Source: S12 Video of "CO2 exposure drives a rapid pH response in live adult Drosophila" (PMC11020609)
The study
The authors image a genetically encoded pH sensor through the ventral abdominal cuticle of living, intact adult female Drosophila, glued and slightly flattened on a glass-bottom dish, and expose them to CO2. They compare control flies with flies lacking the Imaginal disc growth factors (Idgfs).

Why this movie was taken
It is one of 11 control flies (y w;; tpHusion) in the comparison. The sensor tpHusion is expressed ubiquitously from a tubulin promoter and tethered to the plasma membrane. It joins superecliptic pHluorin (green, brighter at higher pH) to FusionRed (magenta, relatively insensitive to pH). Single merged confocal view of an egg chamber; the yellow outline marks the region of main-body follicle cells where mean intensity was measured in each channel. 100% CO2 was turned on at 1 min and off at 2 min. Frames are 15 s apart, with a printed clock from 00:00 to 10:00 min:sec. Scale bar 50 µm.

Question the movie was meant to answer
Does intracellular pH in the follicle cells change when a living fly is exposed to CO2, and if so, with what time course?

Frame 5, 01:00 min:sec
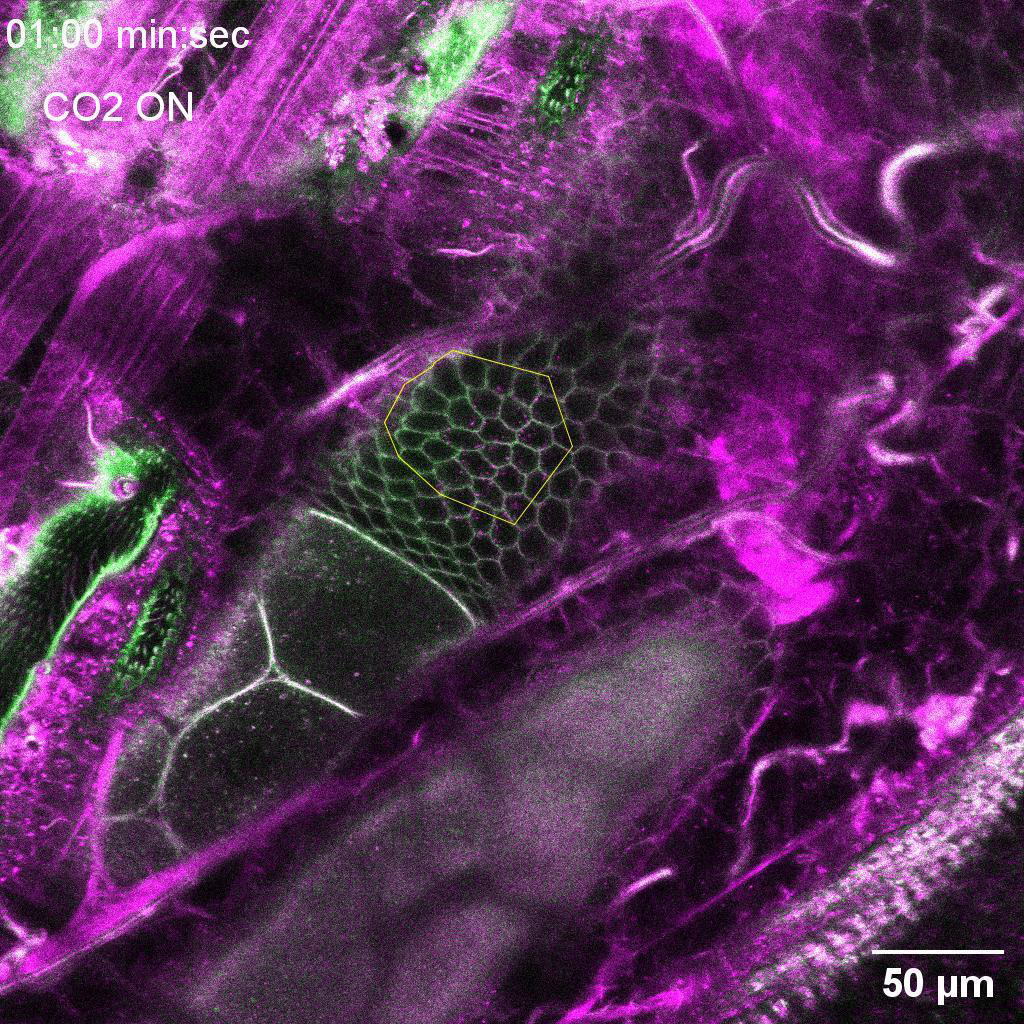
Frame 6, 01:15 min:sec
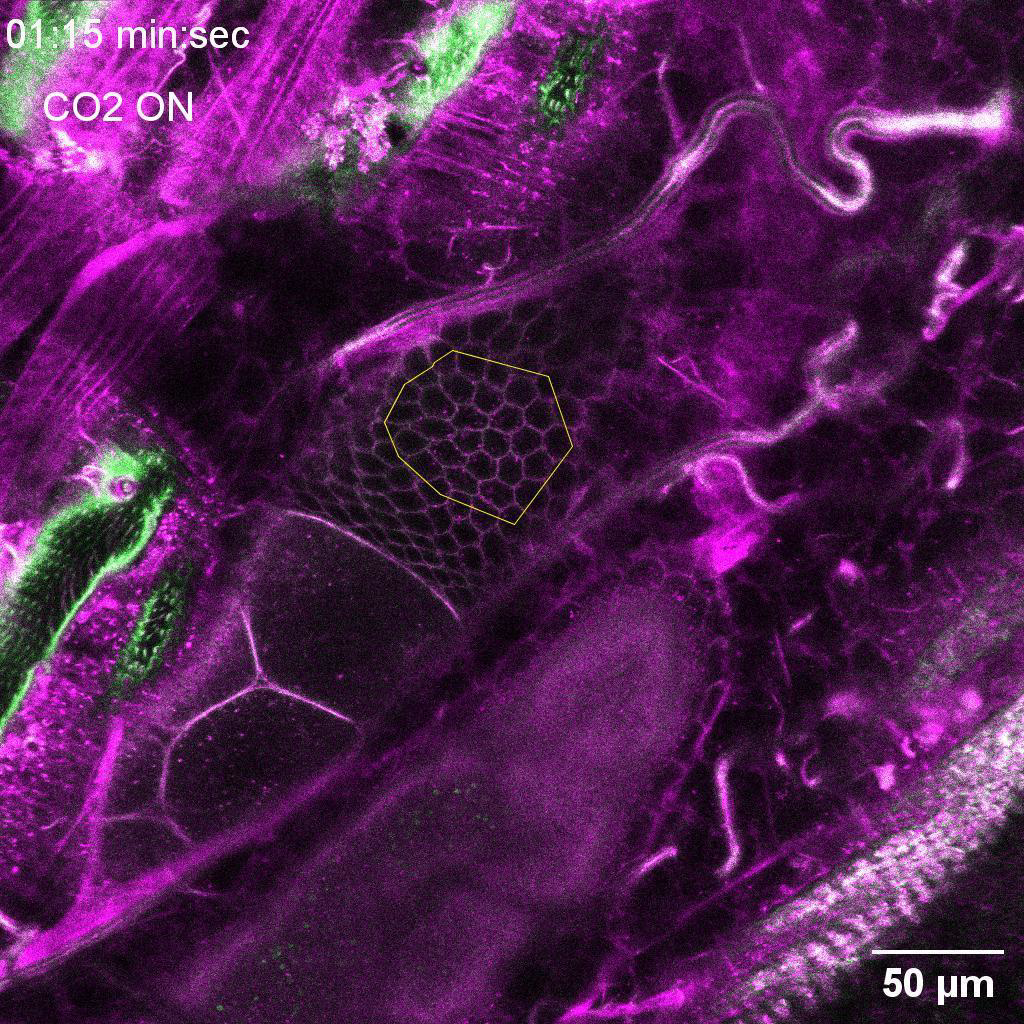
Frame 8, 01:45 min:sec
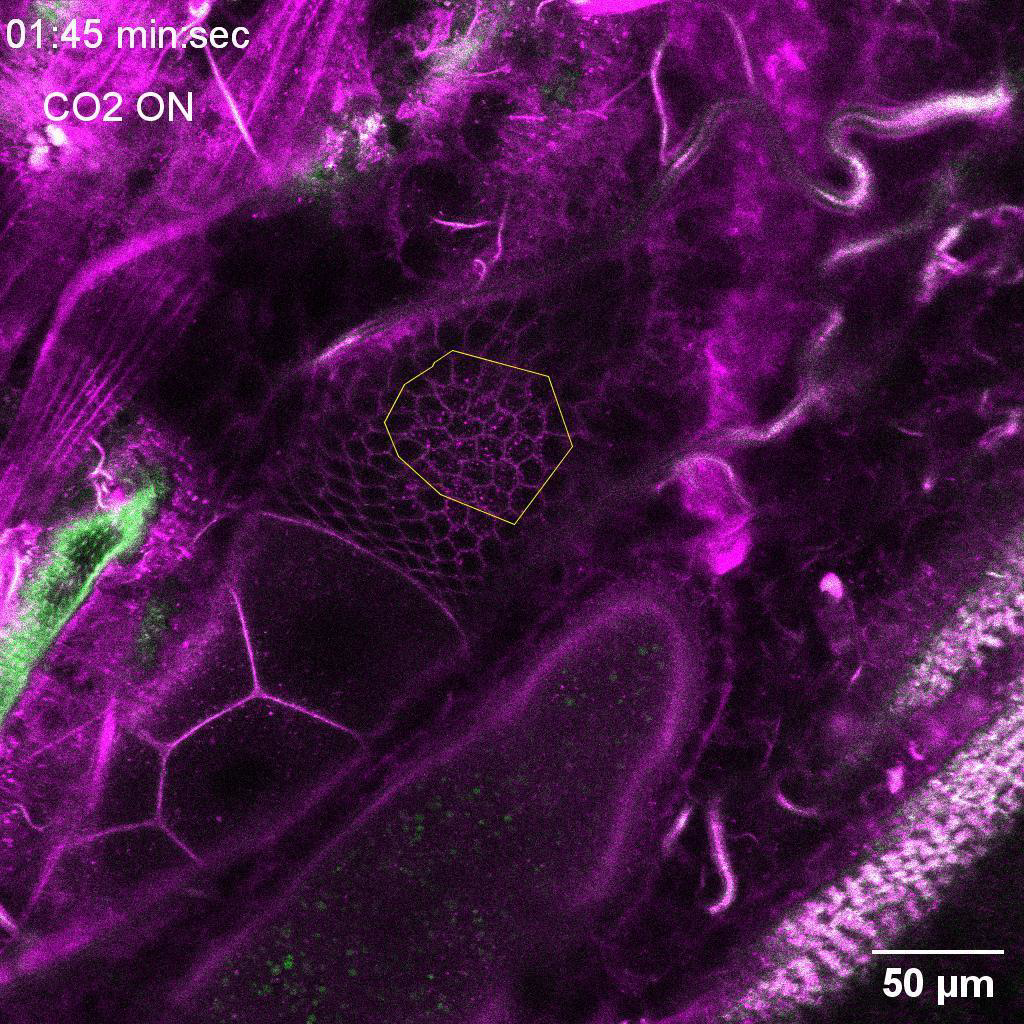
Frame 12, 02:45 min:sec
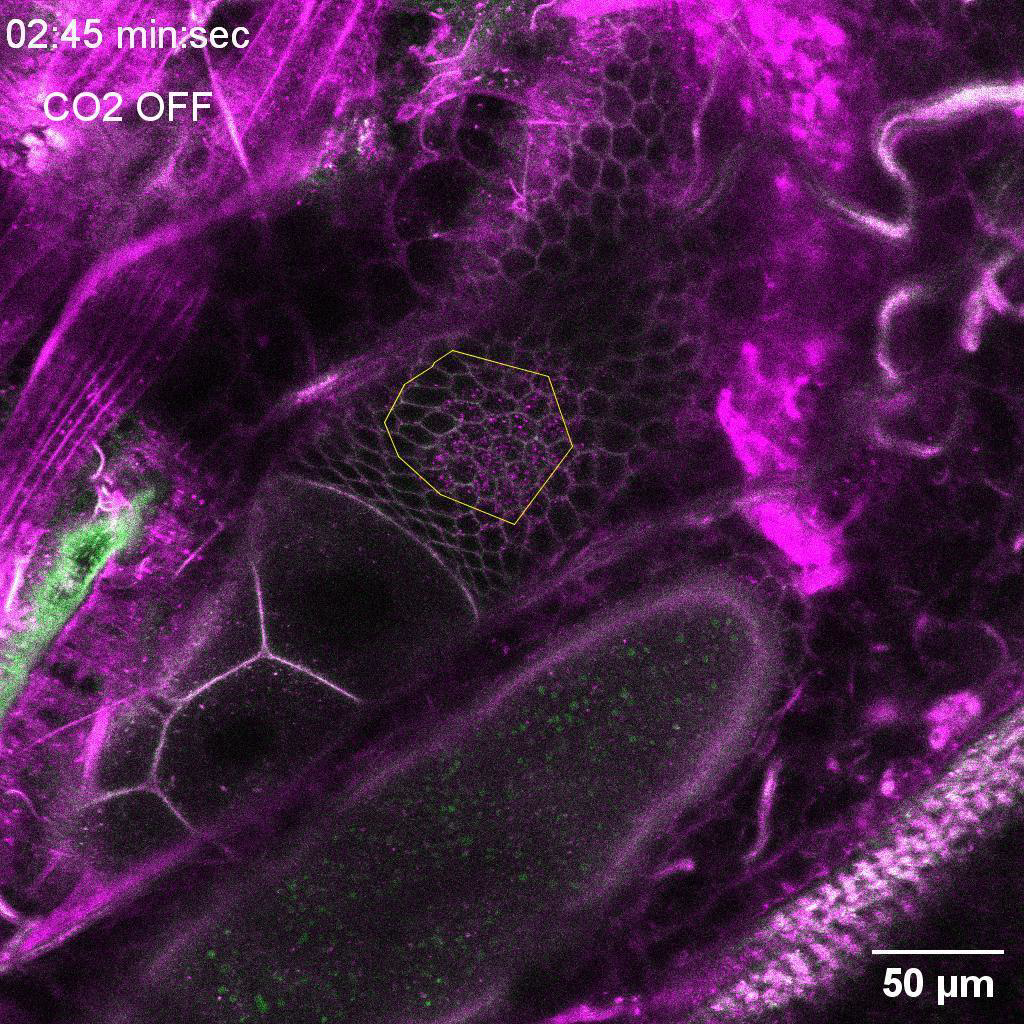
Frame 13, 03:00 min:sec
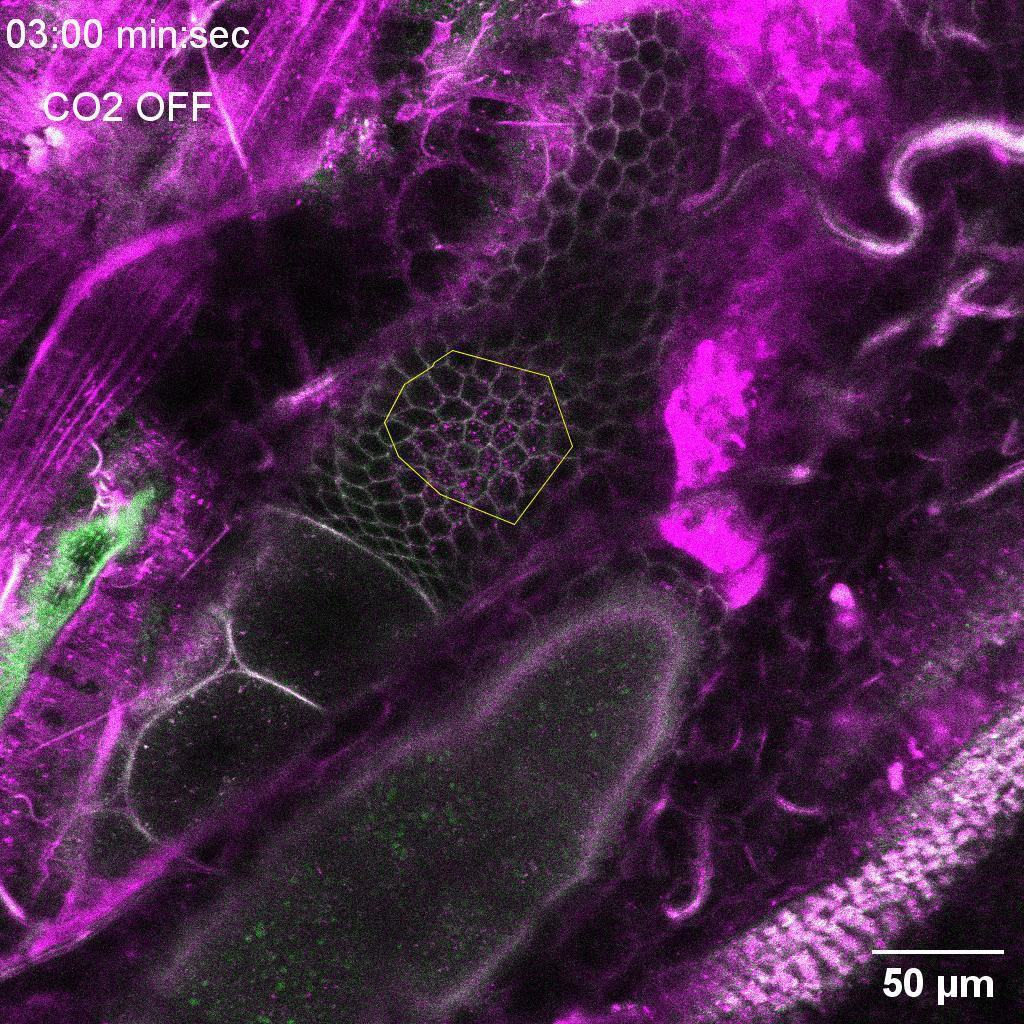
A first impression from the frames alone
CO2 onset and the recovery burst put the abdomen into nearly the same posture. Seen: at 01:00, the first CO2 frame, and again at 02:45, 45 s after CO2 ends, the same rearrangement appears. Looped probable tracheae swing into view, a bright FusionRed-rich body appears beside the scaly cuticle, the speckled striated field largely disappears, the neighbouring chamber advances posteriorly, and the tissue behind the chambers is displaced. By 03:15 the striated field is back. The notes attribute these lurches mainly to ovary, oviduct or gut because the body-wall muscle on the opposite flank holds still, but this flank clearly does change. Inference: one repeatable motor act, such as an abdominal or oviduct contraction, may be triggered both when CO2 arrives and when it leaves. A sensory or central response, or a narrow range of CO2 or pH passed in both directions, could produce that. The measured ratio differs little between the two moments only in being partial (about two thirds or more at 01:00, over two fifths at 02:45), so an exact pH threshold is not shown.

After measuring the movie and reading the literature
Fly's belly lurches similarly entering and leaving CO2
In one glued fly the right side of the belly took up nearly the same pose twice, as CO2 arrived and 45 seconds after it stopped, but none of five other flies did so, and similar movements also recur without any gas change.

What the claim lacks comes first. It is one pair of events in one fly; 0 of 5 other movies repeat it. Muscle imaging, depth, air puffs and repeated pulses would be needed to show a motor act, and none can be had from these files.

The observation itself holds. The right side of the abdomen makes two large excursions, in the first CO2 frame (01:00) and at 02:45, 45 s after gas-off. The displacement fields of the two steps resemble each other (cosine 0.58; next best step 0.34), and frame 12 is much nearer to frame 5 on that flank (37 px) than any of 23 other frames tested (72-97 px). Flank motion is 63-73 px in the bursts, 35 px as the second settles, and at most 19 px otherwise. The poses are near, not identical: viscera are offset by 21 px.

The reader rightly saw the flank itself change. Fat-like tissue, trachea-like tubes and the striated field move together, and at four usable sites the cuticular margin shifts inward by 6-11 µm, then by 4-9 µm, though this estimate depends on threshold and perhaps focus. The left wall matches within about 6 px, yet a left patch changes appearance in CO2. I infer body-wall movement on going under and coming round; contraction and causation by CO2 are untested.

A common trigger is poorly supported. The margin stays mostly drawn in after onset but springs back after the second event. Display green/red is 0.81 of baseline at one and 0.49 at the other. Movement fields as alike occur away from gas changes: 31>32 and 39>40 in this movie (0.59), and 2>3 and 40>41 in S1 (0.73). In S16 the CO2-entry step matches a gas-free step (0.58). Against my own earlier account, matches are uncommon: 8 of 858 pairs of large steps in six movies, 2 of 17 here. So the glued mount may explain the likeness, as may chance; one pair cannot decide.

The weaker sequence is mixed: an entry peak in 4 of 5 other movies, clear renewed motion by 03:00 in 3 of 5.

The paper mentions dramatic peristaltic egg-chamber movement as a difficulty. Its two figures and two supplements show no motion analysis. The nearest opened paper describes activity, knock-out and recovery in anoxic Drosophila, without posture; another covers rapid CO2 anaesthesia. What remains new is one fly's near-coincident pose: real, measured, unrepeated and of modest interest.

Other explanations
(a) Local focus, tilt or pressure change rather than contraction, about 0.15. FOR: striated field vanishes, margin edge is threshold-dependent, left patch changes in CO2. AGAINST: strongly non-rigid in-plane field, left wall nearly fixed, nothing switched at 02:45.
(b) Ovary, oviduct or gut movement pushing the flank, about 0.15. FOR: the paper names peristalsis around the egg chambers. AGAINST: the margin and flank move with it, and later egg-chamber movements do not produce such flank motion.
(c) One stereotyped motor act released by CO2 arriving and leaving (first reader), about 0.07. FOR: cosine 0.58, the only onset-recovery pair among 8 high matches in 858. AGAINST: 0 of 5 repeats; differing margin course; 45 s delay after gas-off; gas-free pairs equally alike, here (31>32 vs 39>40, 0.59) and in S1 (2>3 vs 40>41, 0.73), and in S16 the CO2-entry step 5>6 matches a gas-free step 29>30 (0.58).
(d) Same CO2 or pH window crossed in both directions, about 0.03. AGAINST: display ratio 0.81 vs 0.49; 0 of 5 repeats. Nerve or muscle pH was not measured.
(e) Unexplained remainder, about 0.05. Chance or mount constraint as the reason for the pose match is compatible with the main explanation, (a) and (b); one pair of events cannot separate them.

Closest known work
Nearest opened paper on the behaviour: PMC2092388 (opened, passages): Drosophila entering anoxia show a CO2-output spike possibly from escape activity, then knock-out, with activity returning after normoxia. Same: activity, quiet, return. Differs: anoxia, minutes to hours, whole-fly sensor, no posture.
PMC11020609 (opened, passages): same movie; egg-chamber peristalsis, no CO2-timed flank pose.
PMC4609961 (opened, passages): 100% CO2 anaesthetises flies rapidly; cites block of neuromuscular glutamate receptors. No entry or emergence pose.
PMC1526757 and PMC5702315 (title/abstract opening only): contractile ovary sheaths; ventral abdominal muscle function.
Left as new: only that in one fly the flank pose at entry and at early recovery nearly coincide. Searches covered titles and abstracts of open papers.

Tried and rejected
Un-shifted correlation gave near zero for 5 vs 12; too shift-sensitive to decide. Hand-picked landmarks superseded, one contaminated by the scale bar. First dense run produced no output. Left-patch phase correlation jumped 70 px at frames 9-11 and was not used as a shift, but it leaves a left-side appearance change unexplained. Two margin sites discarded; the averaged margin trace of a check may include the scale bar. My first account, that the mount makes matching poses common, was weakened by the base-rate test (8 of 858 pairs). Identity of the striated field, tubes and bright bodies not established.

